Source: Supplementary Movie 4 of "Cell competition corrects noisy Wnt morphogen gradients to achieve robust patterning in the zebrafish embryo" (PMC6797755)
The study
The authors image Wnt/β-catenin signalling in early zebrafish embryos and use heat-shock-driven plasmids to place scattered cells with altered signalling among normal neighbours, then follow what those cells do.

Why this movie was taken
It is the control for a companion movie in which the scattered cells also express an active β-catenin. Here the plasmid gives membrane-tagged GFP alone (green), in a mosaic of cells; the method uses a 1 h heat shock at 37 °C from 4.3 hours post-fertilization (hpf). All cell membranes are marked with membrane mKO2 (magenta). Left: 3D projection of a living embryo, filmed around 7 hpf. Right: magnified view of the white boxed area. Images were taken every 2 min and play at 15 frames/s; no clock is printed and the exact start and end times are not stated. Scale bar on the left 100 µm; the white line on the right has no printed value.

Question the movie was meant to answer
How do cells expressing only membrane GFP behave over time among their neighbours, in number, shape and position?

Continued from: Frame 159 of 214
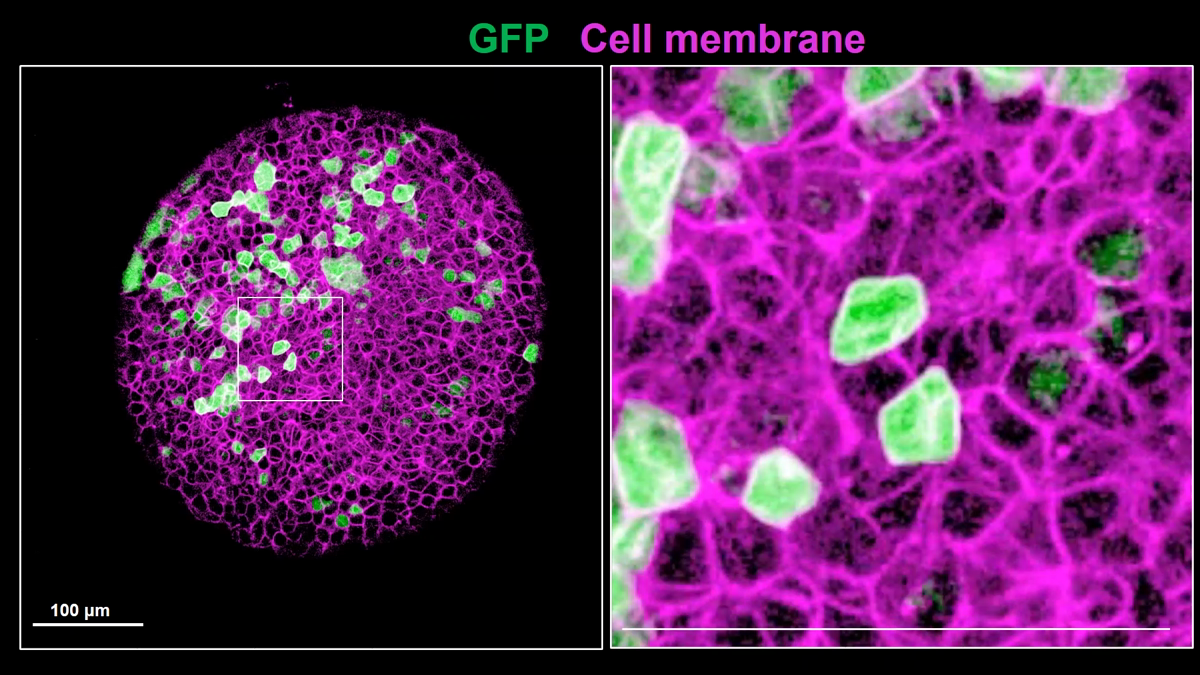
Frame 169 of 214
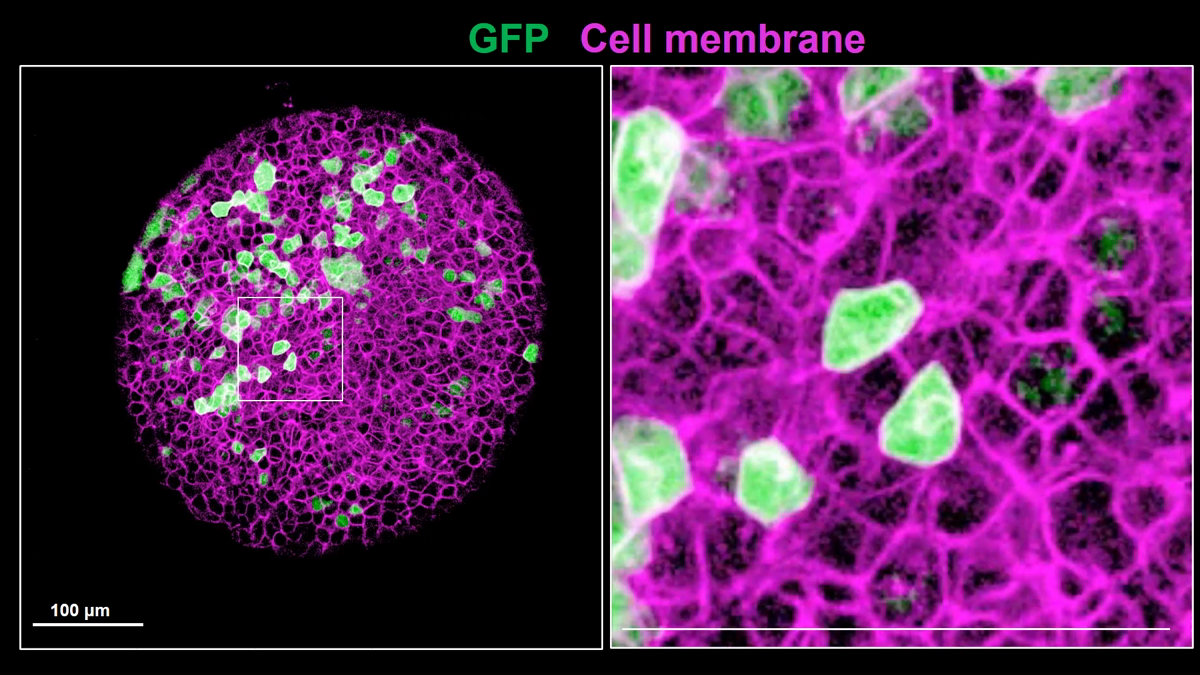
The central GFP cells stay whole and keep their places while their outlines change, as expected if cortical tension and contacts are redistributed without any cell being expelled. The lower cell keeps the peak facing its partner, but its base gradually rounds, turning a polygon into a teardrop. The straight ridge below that peak breaks up without daughters appearing, further evidence that it was a fold or facet. The upper cell tapers again toward its outer corner, so its squarer shape was temporary. A third bright cell nearby also changes outline, and the gap between the pair remains.

Among the weakly labelled neighbours, the compact central patch disperses into separate speckles within the same mKO2 outline, so it was not a lasting structure. Two adjacent weak cells brighten briefly, then dim. Shifting internal membrane or changing depth could explain this; death is not indicated, because the outlines persist without visible breakup. Unlabelled cells rearrange alongside them.

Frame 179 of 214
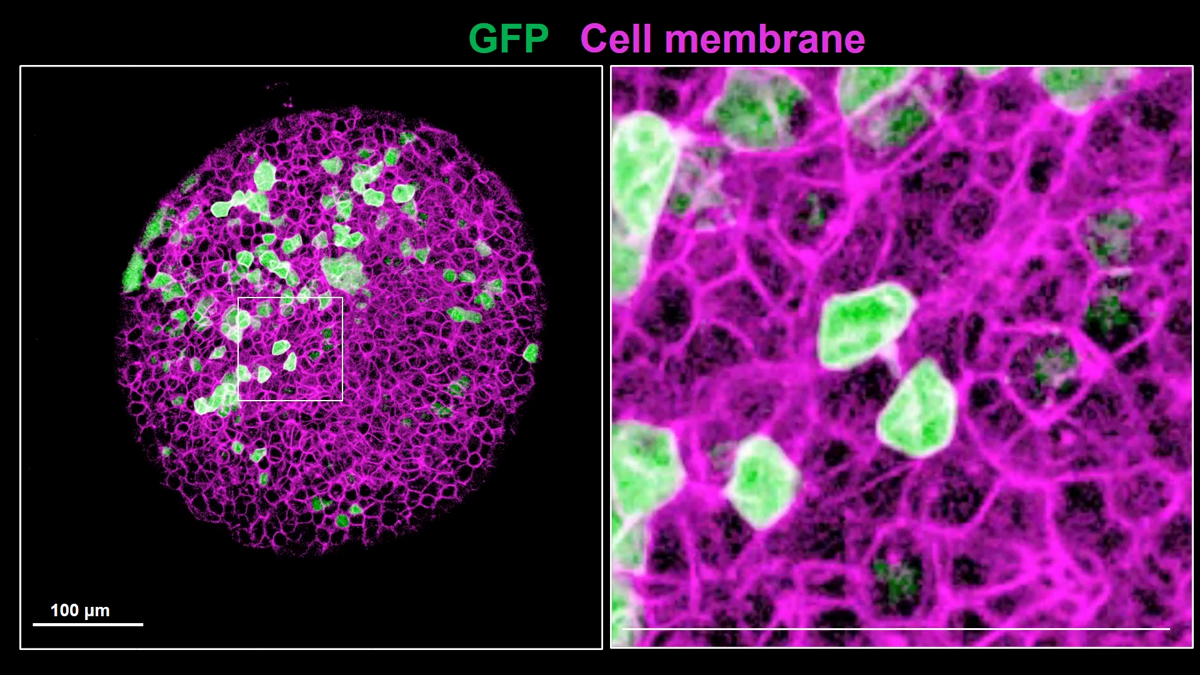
The upper cell of the central pair puts out a process toward its partner, the kind of exploratory protrusion that loosely adhesive deep cells use to test or grip neighbours. It starts as a faint nub at the cell's lower corner and over about 8 min grows until it crosses most of the gap, near the partner's peak. Both membrane markers probably contribute to it, as expected for a thin extension of plasma membrane. Contact is possible but unresolved, and the cell bodies stay apart.

The lower cell's teardrop peak blunts slightly while its ridges shift without forming daughters. The third bright cell lengthens into a taller polygon.

A weakly labelled neighbour becomes rounder in outline as its speckles gather. That could be early mitotic rounding, but a deeper round cell showing through would look similar, and no division follows yet. Another weak cell briefly holds a bright spot, then shows more GFP speckles, probably internal membrane or a change in depth. No GFP cell visibly breaks up or is expelled.

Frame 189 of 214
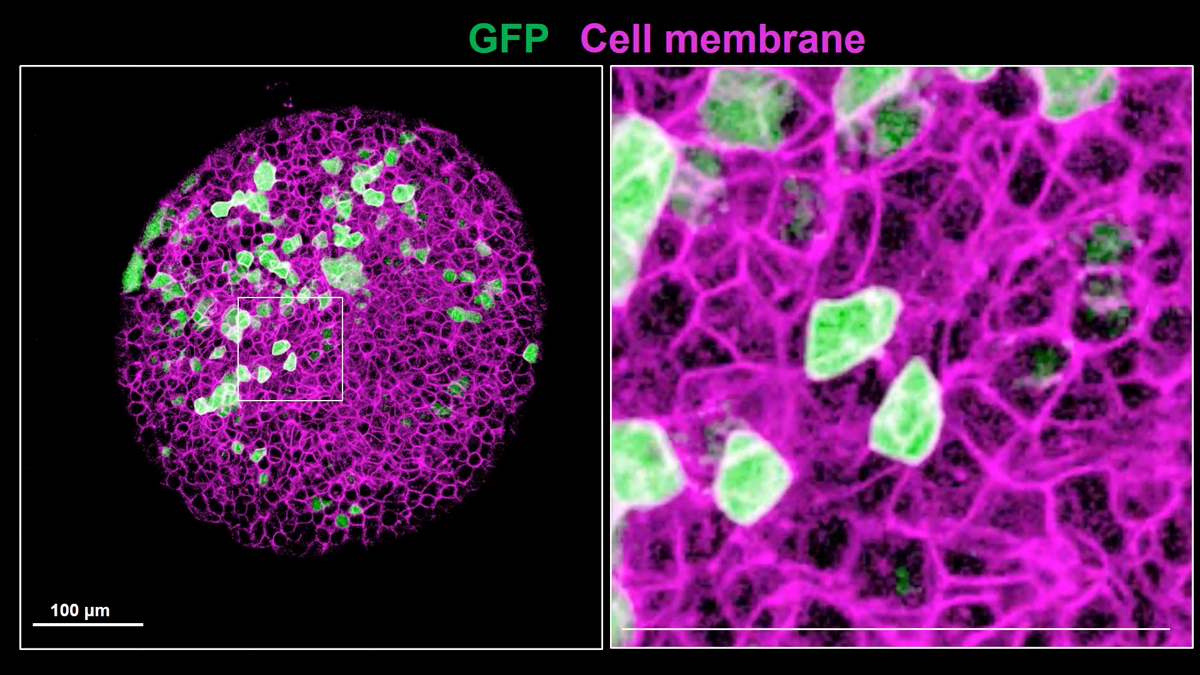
The upper cell of the central pair withdraws the process it had sent toward its partner. It soon shortens to a small nub and the cell bodies stay apart. This looks like a brief exploratory protrusion that formed no lasting adhesion, although retraction out of the sampled depth would look much the same.

As it goes, the lower cell draws its blunted peak out again and narrows, while the upper cell trades its oval outline for straighter flanks. The third bright cell becomes more diamond-shaped. All three shift about 2 µm in the same direction over about 10 min, and the unlabelled cells around them move by a similar amount, so they are carried with the surrounding tissue or by embryo drift.

The weakly labelled cell that had rounded flattens into a lens shape without dividing, which weakens the mitotic reading. The two weak cells above it dim and then recover, while another fades to a small spot within its mKO2 outline; low expression or changing depth explains this better than death. No GFP cell visibly breaks up.

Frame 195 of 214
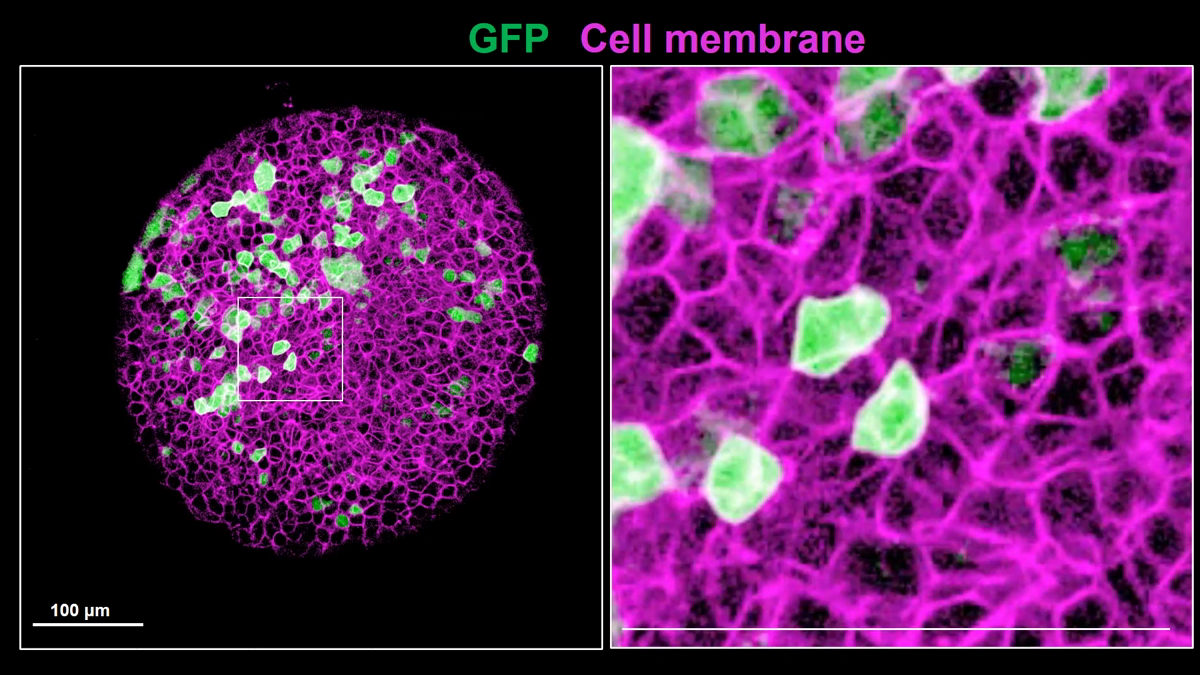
The bright GFP cells keep remodelling without dividing or breaking up, so they still behave as integrated deep cells. The upper cell of the central pair has not finished probing. Its nub lengthens again into a short process toward the partner, then shrinks back until it is no longer distinct. This repeated extension and withdrawal fits transient exploratory protrusion better than a lasting attachment, though contact remains unresolved.

The lower cell keeps its peak but skews as its base spreads to one side, probably by redistributing cortical tension and contacts. The third bright cell grows more compact. These cells and several weakly labelled and unlabelled neighbours drift the same way, which favours tissue flow or embryo drift over active migration by GFP cells.

The small spot I noted within one mKO2 outline disappears without visible fragments, while the flattened weak cell keeps a compact GFP patch and does not divide. Fading of so weak a signal fits changing depth or internal membrane, and is not evidence of cell loss.

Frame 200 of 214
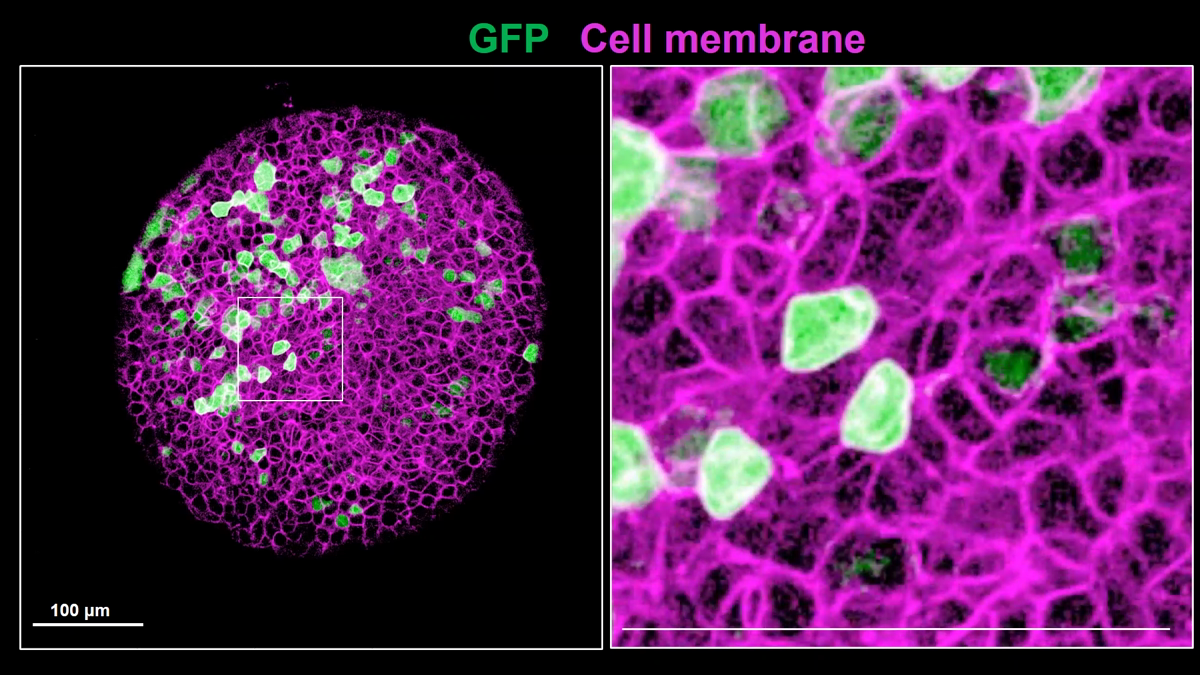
The lower cell of the central pair now probes sideways, away from its partner. A short process grows from its flank toward the weakly labelled neighbour, persists for a few images, then is no longer attached. A pale streak remains in the gap, perhaps a stranded tip or retraction fibre, or simply the neighbour's membrane. In the last step the cell's long-lived peak also collapses into a smooth, blunt outline. Released adhesion and cortical tension would pull it in this way, though many unlabelled outlines change in the same step, so a shift in sampled depth may contribute. The upper cell's small nub also smooths away. Both cells stay whole.

In the weak neighbour, the GFP patch broadens to fill more of its mKO2 outline. Another weak cell below the pair gradually gains speckles, and one appears at the far side. These are probably low-expressing or deeper cells coming into range; nothing here shows new births.

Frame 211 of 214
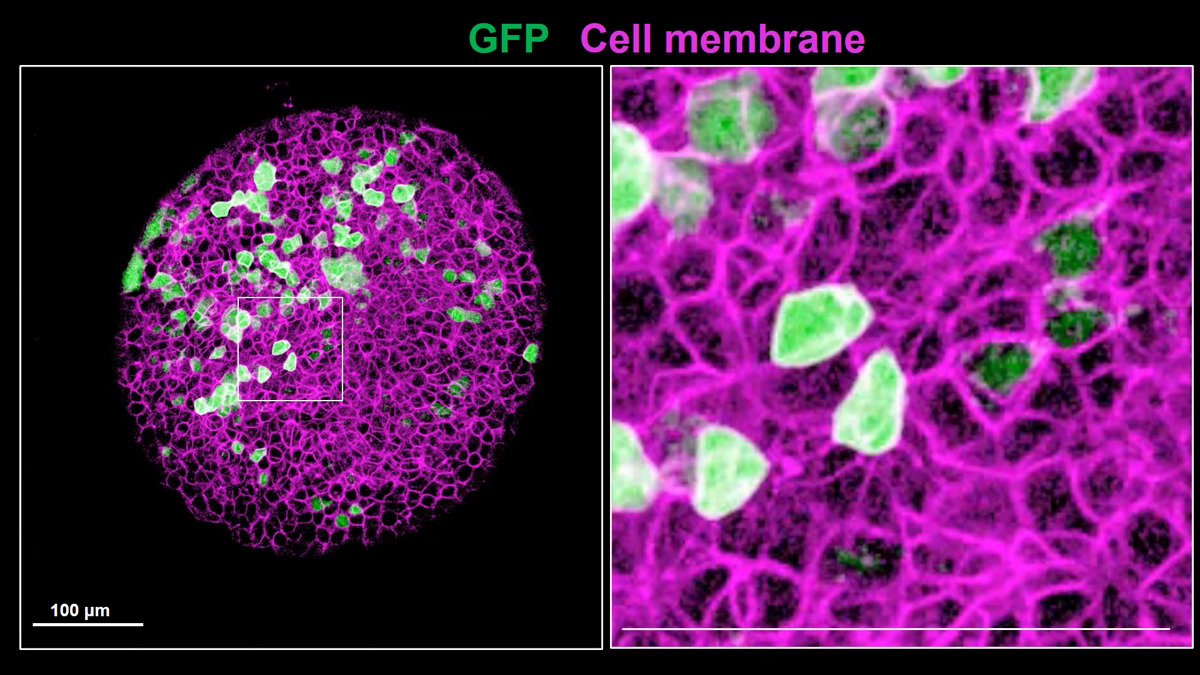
The lower cell of the central pair redraws its peak toward its partner within a couple of images, so the collapse I described was a temporary relaxation rather than a lasting release of adhesion. Its upper end narrows while its base spreads to one side, probably through redistributed cortical tension and contacts. The third bright cell gains a straight flank and a pointed corner, and unlabelled outlines also change. The bright cells stay whole and separate.

The pale streak by the weakly labelled neighbour is no longer distinct, so it left no lasting bridge. That neighbour's GFP becomes more speckled, while the speckles in the weak cell below the pair condense into a short streak, consistent with shifting internal membrane or sampled depth.

The magnified view then holds its last image, so the final stillness is not cellular arrest. Across the close-up sequence, the followed bright GFP cells reshape repeatedly but neither divide, fragment nor get expelled, supporting their use as a control for the active β-catenin cells.

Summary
The blastoderm is loosely adhesive deep cells beneath a thin enveloping layer, and its packing depends on changing contacts and cortical tension. Membrane GFP marks scattered cells that should signal like their neighbours. The whole-embryo sequence (frames 1 to about 103) holds 51 distinct images, each shown about twice, so at 2 min per image it spans about 100 min. GFP cells stayed integrated as the tissue rearranged, and at least two divided by frame 28. Dim cells then vanished from one flank as the visible disc shrank from about 447 to 396 µm across, and unlabelled cells went with them, so tilt or depth change is likelier than death. The close-up (about 106–205) replays the same 100 min. There the central pair reshaped reversibly, extended and withdrew short processes, and shifted about 9 and 6 µm, close to the 7 µm shift of unlabelled cells around them, without dividing or fragmenting.

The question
Partly answered. For shape and position the answer is clear: GFP cells remain intact, polygonal to teardrop-shaped, embedded among neighbours, with outlines changing as unlabelled outlines do. Frames 109, 145, 179 and 211 show this for the bright central pair and a third bright cell. For number the answer is weaker. Frames 1 and 109 show GFP cells still abundant, and the total GFP-bright area is nearly unchanged, with no obvious fragmentation or extrusion. In the companion movie, labelled specks and broken cells are readily visible, so breakup on that scale would probably have been noticed here. Tilt, depth changes and overlap prevent a reliable count, and weak cells cannot be followed continuously. The movie supports membrane GFP as a benign control. It cannot exclude rare losses, and because every cell was heat-shocked and imaged, it cannot isolate those effects without an untreated embryo.

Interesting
1. The upper cell of the central pair repeatedly extends and retracts a process toward its partner over several minutes (frames 171–195), and the lower cell keeps redrawing its peak. They may be sampling contacts. Reshaping is certain; contact is not. Faster, finer 3D imaging with an actin reporter, with and without reduced E-cadherin, would test it.

2. The followed bright cells do not divide in about 100 min, although at least two GFP cells elsewhere divided within the first 12 min. Lengthening, unsynchronised cell cycles could explain this, as could the short recording. Confidence is low. Nuclear and cell-cycle reporters, comparing GFP and unlabelled cells, would decide.

3. Broad, thin GFP patches about 40 µm across (frame 109) are probably enveloping-layer cells, a size that fits wild-type areas reported at 6 hpf (750–1750 µm², PMC8034978). The mosaic may therefore span two tissues that respond differently to altered signalling. Confidence is moderate. Optical sections with an enveloping-layer marker would show which layer each cell occupies, allowing the layers to be analysed separately.

